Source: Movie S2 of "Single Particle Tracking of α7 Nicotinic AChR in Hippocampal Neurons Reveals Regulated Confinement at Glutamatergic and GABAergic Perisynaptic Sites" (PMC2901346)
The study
The authors label individual α7 receptors on the surface of live cultured rat hippocampal interneurons and track how they move in the membrane, relative to synaptic markers and after drugs acting on the cytoskeleton, neuronal activity or the receptor.

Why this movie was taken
It is an example recording from untreated neurons, 21 days in vitro, co-transfected at day 11. Green is EGFP-gephyrin, marking GABAergic (inhibitory) postsynaptic sites; red is mCherry-Homer1c, marking glutamatergic (excitatory) postsynaptic sites. According to the methods, these markers were imaged before the quantum-dot movie, so they are probably a still background. White spots are quantum dots bound through biotinylated α-bungarotoxin to single receptors; quantum dots blink on and off. Single panel, recorded at 20 Hz, 37°C; printed clock 0.00 to 39.10 s. About half of the file's frames are distinct. Scale bar 1 µm.

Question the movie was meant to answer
How do individual α7 receptors move on the neuron surface over tens of seconds, and how does any movement relate to the two kinds of postsynaptic marker?

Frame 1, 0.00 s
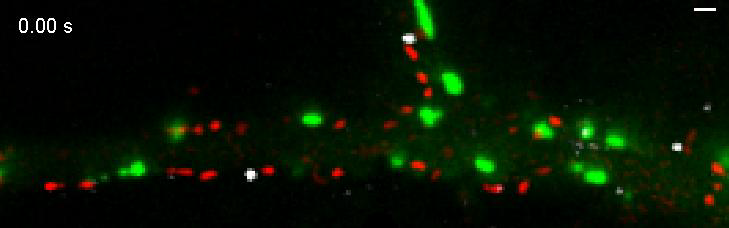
The surface of a hippocampal interneuron dendrite is a fluid membrane in which receptors can diffuse sideways until binding partners, scaffolds or the submembrane cytoskeleton hold them back. α7 receptors are pentameric, calcium-permeable channels opened by acetylcholine or choline, so where they dwell helps set which synapses they can influence. Here quantum dots report single receptors through α-bungarotoxin. The toxin also blocks the channel, so the movie probes movement of surface receptors rather than their signalling.

This dendrite and its side branch carry many discrete Homer1c and gephyrin clusters, mostly separate and often along the shaft margins, as expected where excitatory and inhibitory synapses contact an interneuron shaft directly. Labelled α7 receptors are sparse. One bright dot on the branch lies about 0.4 µm from Homer1c but also only about half a micrometre from a large gephyrin cluster. Another sits near Homer1c on the lower margin, and a third abuts a faint Homer1c patch. Another signal overlaps a gephyrin cluster, and dimmer ones lie away from strong clusters. α7 therefore starts both near synaptic markers and outside them.

A single frame cannot show whether proximity means anchoring, a passing encounter or chance overlap within optical resolution. The test is which receptors stay confined and which explore the membrane, allowing for blinking and for markers that probably do not update.

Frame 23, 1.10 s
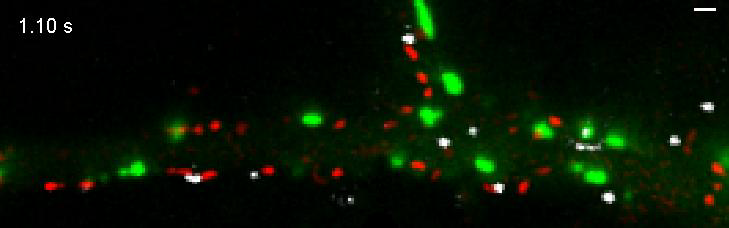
Over about a second, the labelled α7 receptors show different mobilities. The branch receptor, the one near Homer1c on the lower margin and another at the shaft edge touching a Homer1c cluster all keep their positions, consistent with local restraint, though one second is too short to call it anchoring. A receptor near a weak gephyrin spot at the lower dendrite margin instead shifts about 0.6 µm away from it in small, uneven steps, as expected for lateral diffusion; that short path does not suggest directed transport.

The receptor by the faint Homer1c patch disappears and returns in the same place, then shifts roughly 0.3 µm between 0.90 and 1.10 s, perhaps a brief escape from restraint. Its gap is a quantum-dot blink, and the extra receptors now visible are probably blinking on rather than being newly inserted. A signal appears twice, about 0.9 µm apart, along Homer1c clusters further along the shaft, but the dark gap leaves open whether this is one receptor.

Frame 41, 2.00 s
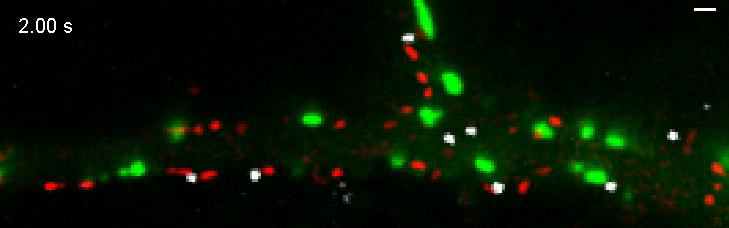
The receptor at the lower dendrite margin now shows the reversals expected of diffusion. It drifts back to the weak gephyrin spot by 1.40 s and lingers beside it until 1.70 s. Within the next 0.1 s it jumps roughly half a micrometre to the edge of a strong gephyrin cluster, where it remains at 2.00 s. This is a visit, not yet capture.

Two receptors away from strong clusters in the mid-shaft, just over 1 µm apart, behave differently: one wanders within about half a micrometre while its neighbour barely moves. Local membrane obstacles or binding partners, rather than synaptic scaffolds alone, probably set mobility.

Receptors on the branch and at the shaft edge only jitter. The one by the faint Homer1c patch keeps moving away instead: it swings back by about 0.2 µm at 1.30 s, then blinks and by 2.00 s lies about 0.6 µm from where it started. It was therefore not held at its first position. The smeared signal near gephyrin fades, and blinking cannot be separated from departure.

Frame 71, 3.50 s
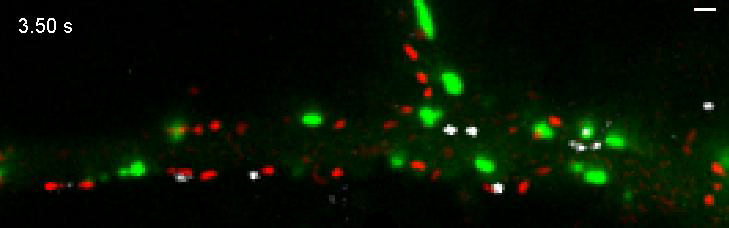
Diffusion and local restraint continue side by side, and nearness to gephyrin does not by itself settle which applies. The receptor that jumped to the strong gephyrin cluster stays within about half a micrometre of its edge, covering only about 0.4 µm until 3.00 s, so the visit lasted at least a second. It then flickers, shows in the same place at 3.30 s and is dark at 3.50 s.

In the mid-shaft, the wandering α7 receptor moves roughly 0.8 µm toward gephyrin at the branch base between 2.50 and 3.00 s, stops about half a micrometre short of the cluster and pauses there, while its neighbour holds still. This looks like free exploration with a pause rather than capture by the scaffold.

Beside Homer1c, most receptors still only jitter, and one blinks off and returns in place. Another creeps about 0.5 µm along a Homer1c patch, so a Homer1c-rich zone can permit slow movement. The branch receptor is dark from 3.40 s.

The broken-up signal near the upper gephyrin clusters returns as the same spots in the same places, and they brighten and dim together. That favours a single, nearly stationary blinking dot out of focus over a fast receptor.

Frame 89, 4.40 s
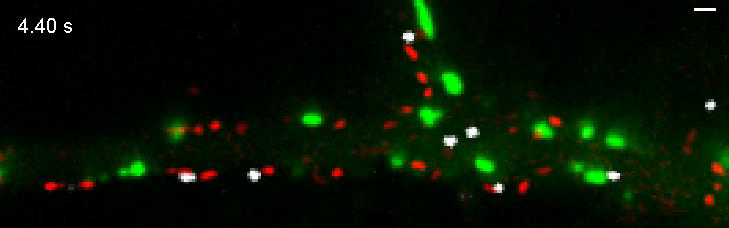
Α7 receptors keep both behaviours, and restraint now appears near each kind of synaptic marker. The branch receptor that had gone dark returns at 3.70 s in its old place at the end of a Homer1c cluster and stays there apart from a single flicker, so its loss was a blink. A receptor reappears at the edge of the strong gephyrin cluster by 3.60 s and moves only about 0.2 µm through 4.40 s. The dark gap before it was about 0.2 s and its position is close, so it is very likely the earlier visitor; its stay exceeds two seconds and looks more like local trapping than passing contact.

In the mid-shaft, the wanderer lingers near gephyrin until 3.80 s, moves about 0.7 µm away by about 4.00 s, then shifts roughly 0.3 µm sideways by 4.40 s. Its neighbour barely moves, so whole-dendrite drift cannot explain the move.

A receptor at a Homer1c patch on the lower margin shifts about 0.3 µm within 0.1 s, then lingers, consistent with confinement that still allows small steps. The broken-up signal by the upper gephyrin flickers out as a whole, again as one blinking, out-of-focus dot would.

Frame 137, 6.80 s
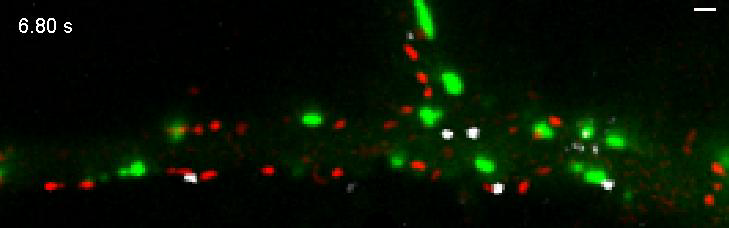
Restraint at the inhibitory sites now looks leaky, and one α7 receptor visits two of them in turn. The receptor at the strong gephyrin cluster slips along its edge by 5.20 s, moves off by 5.60 s and reaches the weak gephyrin spot at 5.80 s, then comes straight back to overlap the strong cluster by 6.20 s. It hardly pauses at the weak spot. It stays visible almost throughout, so one receptor makes the round trip of about 1 µm each way. The trapping inferred earlier is better read as loose, reversible holding.

Another α7 receptor slides back and forth over about 1 µm along a Homer1c patch on the lower margin, while the shaft-edge and branch receptors each blink off and return in place. Homer1c proximity therefore accompanies both holding and shuttling.

The mid-shaft wanderer, away from strong clusters, covers about 0.7 µm with repeated reversals and stays off the gephyrin at the branch base.

The spots near the upper gephyrin keep flickering in the same places, so they probably remain one out-of-focus dot. Fragments just outside the dendrite have uncertain membrane attachment.

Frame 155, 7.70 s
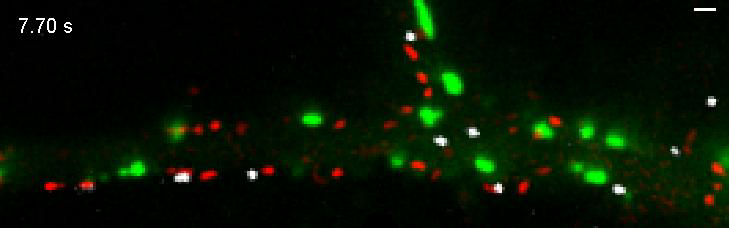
The α7 receptor at the strong gephyrin cluster leaves it again, supporting loose, reversible holding rather than stable capture. It hovers beside the cluster until 7.00 s, steps away by 7.20 s, is dark only briefly at 7.40 s, and by 7.50 s sits between the two inhibitory sites, about half a micrometre from the weak gephyrin spot. Its net shift is only about half a micrometre. Having already touched both sites, it appears to roam a shared stretch of membrane between them, by diffusion.

Beside Homer1c, the branch receptor brightens again in place, while the lower-margin receptor keeps sliding back and forth over roughly half a micrometre. A receptor reappears next to the faint Homer1c patch and moves only about 0.2 µm; its location suggests the one tracked earlier, back after a long dark spell.

The mid-shaft wanderer shifts about 0.7 µm, ending nearer the lower side of the gephyrin at the branch base, while its neighbour stays nearly fixed. A stationary dot away from the markers has uncertain membrane attachment.

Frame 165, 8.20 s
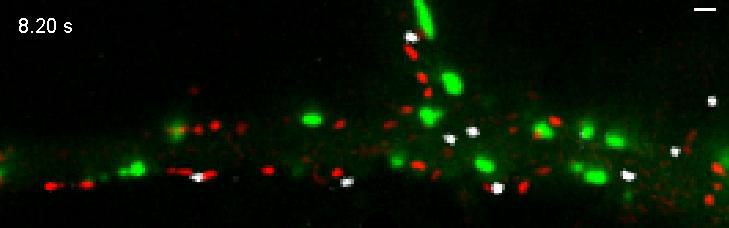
Α7 receptors near Homer1c again divide into movers and holders, and one now reaches a second Homer1c patch. The lower-margin receptor stays under its first patch until 7.80 s, slides about 0.7 µm by 8.00 s, then lingers in the gap, touching the next patch through 8.20 s. A quick step followed by a pause fits diffusion with brief local restraint, so neighbouring excitatory sites could share a mobile receptor. Whether it enters either synapse is below optical resolution.

The receptor between the two gephyrin sites hovers until 8.00 s, then moves about 0.5 µm into the shaft by 8.20 s, away from both. This further weakens the idea of stable capture there. The mid-shaft wanderer drifts about half a micrometre toward its nearly fixed neighbour.

The branch receptor nearly vanishes at 8.00 s and returns in place, as does the receptor beside the faint Homer1c patch; both look like blinks. The next receptor along the lower margin, also near Homer1c, holds until 8.10 s and is dark at 8.20 s, probably another blink. The shaft-edge receptor stays lit and fixed.

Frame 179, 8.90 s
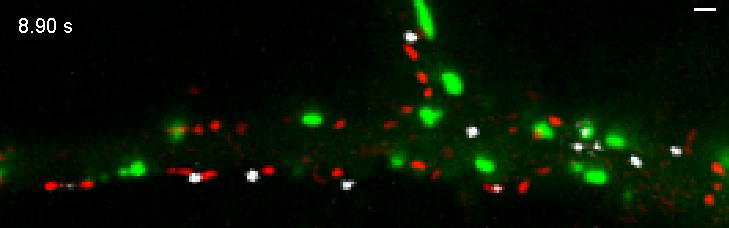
The α7 receptor that left the gephyrin sites keeps exploring extrasynaptic membrane. It holds until 8.30 s, shifts about 0.3 µm by 8.40 s, pauses, then steps roughly 0.5 µm further into the shaft by 8.80 s. It is now clear of both gephyrin clusters it visited, in the stop-and-go manner of diffusion with passing obstacles.

The lower-margin receptor slides about half a micrometre back to its first Homer1c patch by 8.40 s, stays there until 8.80 s and edges into the gap again at 8.90 s, so its first contact with the second patch was brief and reversible.

Most other changes are in dot brightness. Receptors beside the faint Homer1c patch and at two Homer1c sites on the lower margin fade and return in place, supporting confinement there. A signal just outside the shaft, about half a micrometre from a Homer1c patch, gathers from flickering fragments into one sharp dot and holds within about 0.3 µm; a dot coming into focus or slowing would look the same. The mid-shaft wanderer is dark from 8.60 s, leaving blinking or departure open, while its neighbour stays fixed. The spots by the upper gephyrin return in their old places, as one blinking, out-of-focus dot would.

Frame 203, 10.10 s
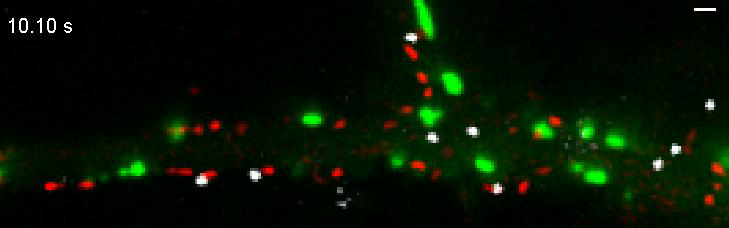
A mobile α7 receptor now moves from one excitatory-site marker to the next. The lower-margin receptor leaves its first Homer1c patch after 8.80 s, reaches the second by about 9.30 s, lies under it until 9.80 s and then slips back about half a micrometre to its near edge. Its steps reverse, so diffusion explains the transfer without transport.

The α7 receptor in extrasynaptic membrane also diffuses unevenly, moving about 0.9 µm deeper into the shaft by 9.10 s and then making smaller, partly reversed steps until 10.10 s. It ends roughly 1 µm from the receptor beside the faint Homer1c patch, which dims, goes dark and returns in place by 9.60 s. The two probably differ in binding partners or local obstacles.

The mid-shaft wanderer probably reappears from 9.20 s, about 1 µm away, just short of gephyrin at the branch base. It visited there earlier, so its loss was at least partly blinking, and this looks like a chance return rather than capture. Its neighbour stays fixed.

The sharp dot just outside the shaft near Homer1c breaks into faint fragments again, so its hold was temporary. The stationary dot beyond the dendrite goes dark and returns in place; its membrane attachment remains uncertain.

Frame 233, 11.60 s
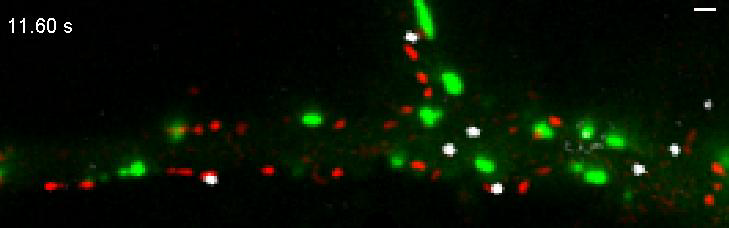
The free α7 receptor in extrasynaptic membrane reverses course, as expected of diffusion. From 10.40 s it makes steps of about half a micrometre deeper into the shaft and toward its lower side, slows until 11.10 s, then moves roughly 1.2 µm back toward the strong gephyrin cluster by 11.40 s. It is still well short of the cluster at 11.60 s. Its neighbour beside the faint Homer1c patch barely moves throughout, so the shift cannot be drift of the dendrite.

The mid-shaft wanderer leaves the gephyrin at the branch base again, creeping almost 1 µm away, mostly after 10.80 s. This second departure supports passing visits rather than capture there.

On the lower margin, the receptor that changed Homer1c patches now shuttles over roughly 0.6 µm around the second one and does not go back to the first. The next receptor holds until 11.40 s and is dark at 11.60 s, from blinking or departure. The shaft-edge and branch receptors stay restrained. The dot outside the shaft disappears and returns in place, probably a blink, but its attachment remains uncertain.

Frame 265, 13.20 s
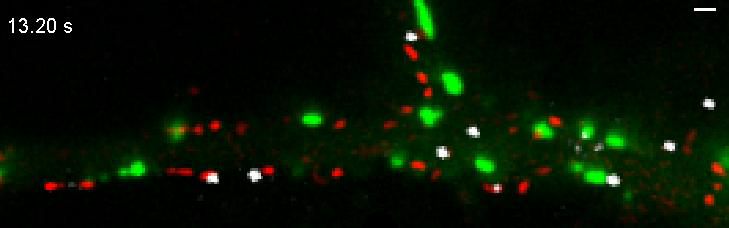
The free α7 receptor returns to the strong gephyrin cluster, so leaving an inhibitory site does not rule out revisiting it. It hesitates until 12.20 s, covering about half a micrometre, then steps about 0.6 µm by 12.40 s and 0.8 µm by 12.60 s to reach the cluster edge. It is nearly motionless there until 13.10 s, then slides about 0.3 µm along the edge. The dot has stayed visible through the excursion with only momentary gaps, so this is the receptor that lingered at the same site before 7.10 s. Diffusion with repeated, reversible encounters explains this; weak binding or crowding there could slow it, but 0.6 s is too short to show capture.

Beside the faint Homer1c patch, its neighbour stays within about 0.4 µm, so the dendrite is not drifting. On the lower margin, the Homer1c neighbour dark at 11.60 s reappears in place by 11.80 s, making its loss a blink. The shaft-edge receptor fades by 13.00 s and weakly returns in place. The mid-shaft wanderer still roams, swinging about 0.8 µm toward gephyrin at the branch base by 12.10 s and back again.

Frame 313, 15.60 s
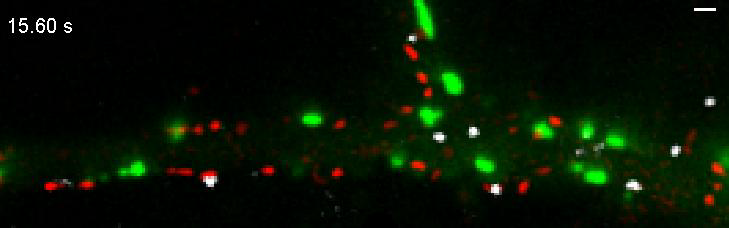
The free α7 receptor stays beside the strong gephyrin cluster for more than two seconds and then slips away, so inhibitory sites seem to slow it reversibly rather than capture it. It is about 0.5 µm off by 13.60 s, back near the edge by 14.00 s, and almost still from 14.40 to 15.20 s. By 15.60 s it has moved roughly 0.9 µm along the margin toward the weak gephyrin spot. This stop-and-go pattern fits weak binding or crowding interrupting diffusion.

The receptor by the faint Homer1c patch shifts about 0.3 µm toward it by 13.60 s, then holds through one dimming, consistent with a small confinement zone. The mid-shaft wanderer pauses until 14.80 s, then moves roughly 0.7 µm toward gephyrin at the branch base by 15.20 s, while its neighbour stays fixed.

The shaft-edge receptor brightens again in place, so its fading was a blink. On the lower margin, one Homer1c neighbour still shuttles within about half a micrometre; the next nearly vanishes at 15.60 s, leaving blinking or departure open.

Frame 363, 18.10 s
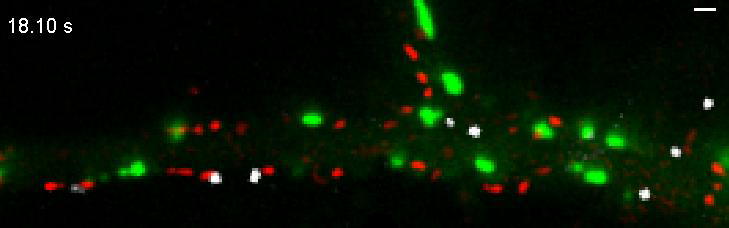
The free α7 receptor becomes almost immobile in membrane away from both markers, so arrest does not need a synaptic scaffold. It passes the weak gephyrin spot and by 16.40 s is about 0.8 µm beyond it, then stays within about 0.1 µm until 17.60 s. Small shifts follow, and at 18.10 s it moves about 0.4 µm sideways, still roughly 0.8 µm from the spot. A local obstacle, a small confinement zone or an unlabelled partner fits this better than gephyrin binding.

The mid-shaft wanderer retreats about 0.5 µm from the gephyrin at the branch base by 16.00 s, comes back by 16.40 s and pauses there for over a second, then steps about 0.4 µm closer by 18.10 s. Repeated reversals near a nearly fixed neighbour fit diffusion, not directed recruitment.

On the lower margin, the Homer1c neighbour that nearly vanished returns in place by 15.70 s, and again after a gap at 17.20 s, so its losses are blinks. Faint, smeared signal between two further Homer1c patches shifts about 0.5 µm toward one, perhaps a fast receptor. The branch and shaft-edge receptors hold until 17.70 s; both are dark at 18.10 s, probably blinking.

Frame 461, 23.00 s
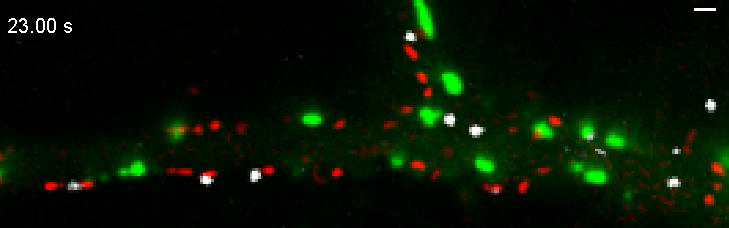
The free α7 receptor escapes its extrasynaptic arrest and diffuses deeper into the shaft, so the arrest was temporary. It shifts about 1.3 µm by 18.90 s, barely moves until 19.80 s, swings back roughly 0.7 µm by 20.60 s, then takes smaller steps inward. By 23.00 s it is about 2 µm from weak gephyrin and 1.5 µm from the receptor beside the faint Homer1c patch, which blinks but stays within about 0.2 µm.

The mid-shaft wanderer now works along the side of the gephyrin at the branch base, ranging over almost 0.9 µm along it and coming repeatedly to within about 0.3 to 0.4 µm of its edge. This is its longest stay beside that inhibitory site, consistent with loose holding around it, though entry cannot be resolved.

Near Homer1c, the branch and shaft-edge receptors return in place, confirming their losses as blinks, although the latter keeps flickering. On the lower margin, one receptor slides about 0.6 µm beyond the far end of the second patch by 21.00 s and is back by 21.60 s, while the next stays fixed. The smeared signal between two further Homer1c patches sharpens by 18.90 s into a receptor touching one of them, which then ranges over about 0.8 µm between the patches.

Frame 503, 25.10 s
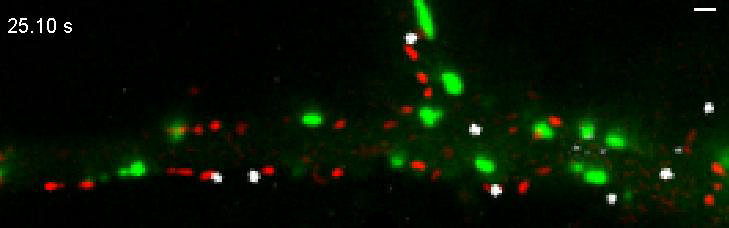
The free α7 receptor makes another excursion through extrasynaptic membrane and turns back, as expected of diffusion. It hesitates until 23.40 s, then moves about 1 µm by 24.00 s, to within roughly 0.9 µm of the receptor beside the faint Homer1c patch. It then retreats about 0.3 µm by 24.80 s and is nearly still at 25.10 s. Its neighbour blinks but barely shifts, so local obstacles or binding partners, rather than dendrite drift, probably account for the difference.

A separate bright dot appears at 25.10 s beyond the margin near the strong and weak gephyrin sites, more than half a micrometre from either. The free receptor is in view elsewhere, so this is a second receptor unblinking or slowing. It does not undo the earlier visits, because the free receptor was followed through them with only momentary gaps.

The mid-shaft wanderer flickers on from 23.60 to 24.50 s near gephyrin at the branch base, moving about 0.4 µm back from it. On the branch and at the shaft edge, receptors blink and return in place, while one lower-margin receptor shuttles within half a micrometre.

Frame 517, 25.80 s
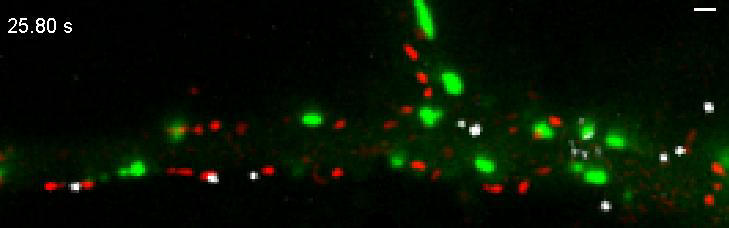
At least two mobile α7 receptors share this stretch of dendrite, because the receptor near the margin by the two gephyrin sites flickers on repeatedly while the free one is in view elsewhere. The margin receptor's visible positions shift about 0.4 µm outward, away from strong gephyrin. The free receptor stays put until 25.20 s, moves roughly 0.7 µm by 25.60 s, briefly backs up, then steps 0.4 µm by 25.80 s to within about 0.8 µm of the receptor beside the faint Homer1c patch. That neighbour blinks off at 25.40 s and returns in place, so closeness has not yet produced shared restraint.

The mid-shaft wanderer reappears at 25.20 s and creeps only 0.3 µm toward its fixed neighbour. Between two further Homer1c patches, a smeared signal sharpens into a dot by 25.80 s with little displacement, consistent with a receptor slowing, although unblinking could look the same. The branch and shaft-edge receptors are dark at the end, probably blinking again.

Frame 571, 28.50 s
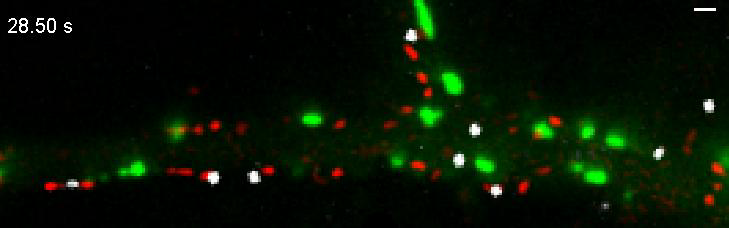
The mid-shaft α7 wanderer leaves the area where it had lingered, so its slow phase beside gephyrin at the branch base was temporary. It sits about 0.6 µm from its fixed neighbour at 26.20 s, is seen intermittently through 27.90 s, then moves across the shaft, ending roughly 1.4 µm from its 26.20 s position at 28.50 s. It is then about 0.6 µm from the edge of a different gephyrin cluster on the lower side, without contact. These successive steps run mostly one way, but so short a run still fits diffusion, and the neighbour's stillness excludes drift.

The free receptor comes within about 0.3 µm of the receptor beside the faint Homer1c patch by 26.60 s without staying, and from 27.20 s that neighbour is dark. The free one then edges toward its place until about 28.00 s and backs off about 0.7 µm, keeping almost exactly to one line, as if confined to a narrow strip of membrane.

On the branch and at the shaft edge, receptors return in place by 26.20 s and hold, confirming blinks. The receptor between two further patches shuttles within about 0.6 µm, so that membrane remains permissive but confining.

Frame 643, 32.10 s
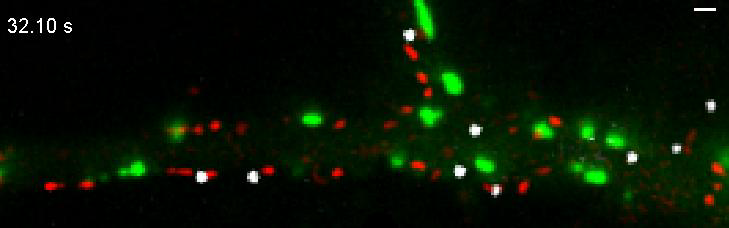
The two α7 receptors near the faint Homer1c patch separate again, so coming close did not hold them together. The free one keeps to the same narrow line, moving back and forth along it over about 0.8 µm with hardly any sideways spread until 31.40 s. Its dark neighbour flickers on beside Homer1c at 30.40 s and from 31.10 s, in its old place, while the free one is visible too, so the neighbour only blinked and no swap is needed. The free receptor then moves off and by 32.10 s is about half a micrometre from the edge of an upper gephyrin cluster.

The mid-shaft wanderer first retreats about 0.7 µm by 29.00 s, returns and pauses from 29.70 to 31.00 s, then steps roughly 0.8 µm toward the lower margin after 31.50 s without touching a marker.

Along lower-margin Homer1c, one receptor slides into the gap, returns about 0.7 µm by 29.70 s and then moves little, so its restraint varies. The next blinks but stays put. Between two further patches, a receptor crosses most of the gap, about 0.8 µm from beside one patch to near the other by 29.80 s, swings back and repeats it by 30.80 s, then is mostly dark. Branch and shaft-edge receptors hold apart from blinks.

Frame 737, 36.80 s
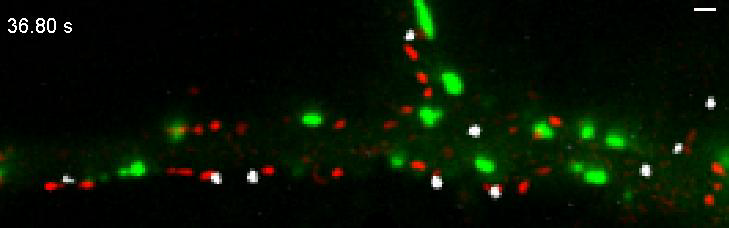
The mid-shaft α7 wanderer now reaches an excitatory-site marker, showing that a receptor from extrasynaptic membrane can meet one by diffusion. It hesitates near the lower margin until 34.30 s, moves about 0.8 µm to a faint Homer1c spot by 34.70 s, and remains beside it through 36.80 s, still shifting about half a micrometre before it steadies after 36.20 s. That could be weak local restraint or a passing visit; overlap cannot establish synaptic entry. Its fixed neighbour excludes drift.

The free receptor pauses about half a micrometre from an upper gephyrin cluster until 33.20 s, touches the cluster edge from 33.50 s and stays there for just over a second, then retreats about 1.2 µm by 36.20 s, another contact without capture. The receptor beside the faint Homer1c patch barely moves.

Between two further Homer1c patches, the dark receptor returns by 32.40 s, making its loss a blink, and now stays mostly near one patch with excursions of up to about 0.4 µm, so its earlier shuttling gives way to tighter restraint. One lower-margin receptor slides roughly half a micrometre, mostly after 36.00 s, while the next holds. The shaft-edge receptor blinks and returns in place.

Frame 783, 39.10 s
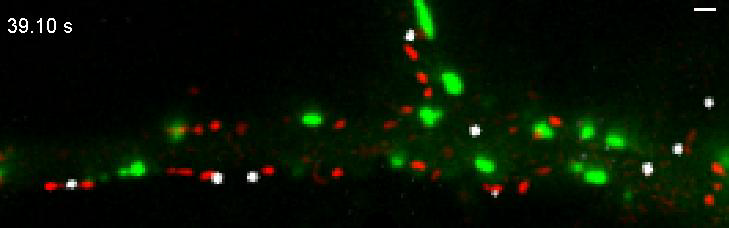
The α7 wanderer stays with the faint Homer1c spot it reached by diffusion, so a mobile receptor can slow beside an excitatory site. It holds until 37.50 s, then moves again, shifting about 0.4 µm past the spot by 38.30 s and jumping about half a micrometre back along it by 38.80 s. It is last seen at 38.90 s, so it has lingered for about 4 s, favouring weak local restraint over a simple pass. It is dark at 39.10 s, so blinking and departure remain open; its mid-shaft neighbour stays fixed.

The free receptor is now locked in extrasynaptic membrane: it has moved less than about 0.15 µm since 36.20 s, its longest arrest, roughly 1 µm or more from any gephyrin or Homer1c. Firm pausing therefore does not require either marker. The receptor beside the faint Homer1c patch and the branch receptor go dark and return in place, both blinks. Lower-margin receptors stay within about 0.4 µm.

Across the movie, α7 receptors switch between diffusion and reversible restraint near both markers and away from them. Proximity to gephyrin or Homer1c alone does not predict mobility.

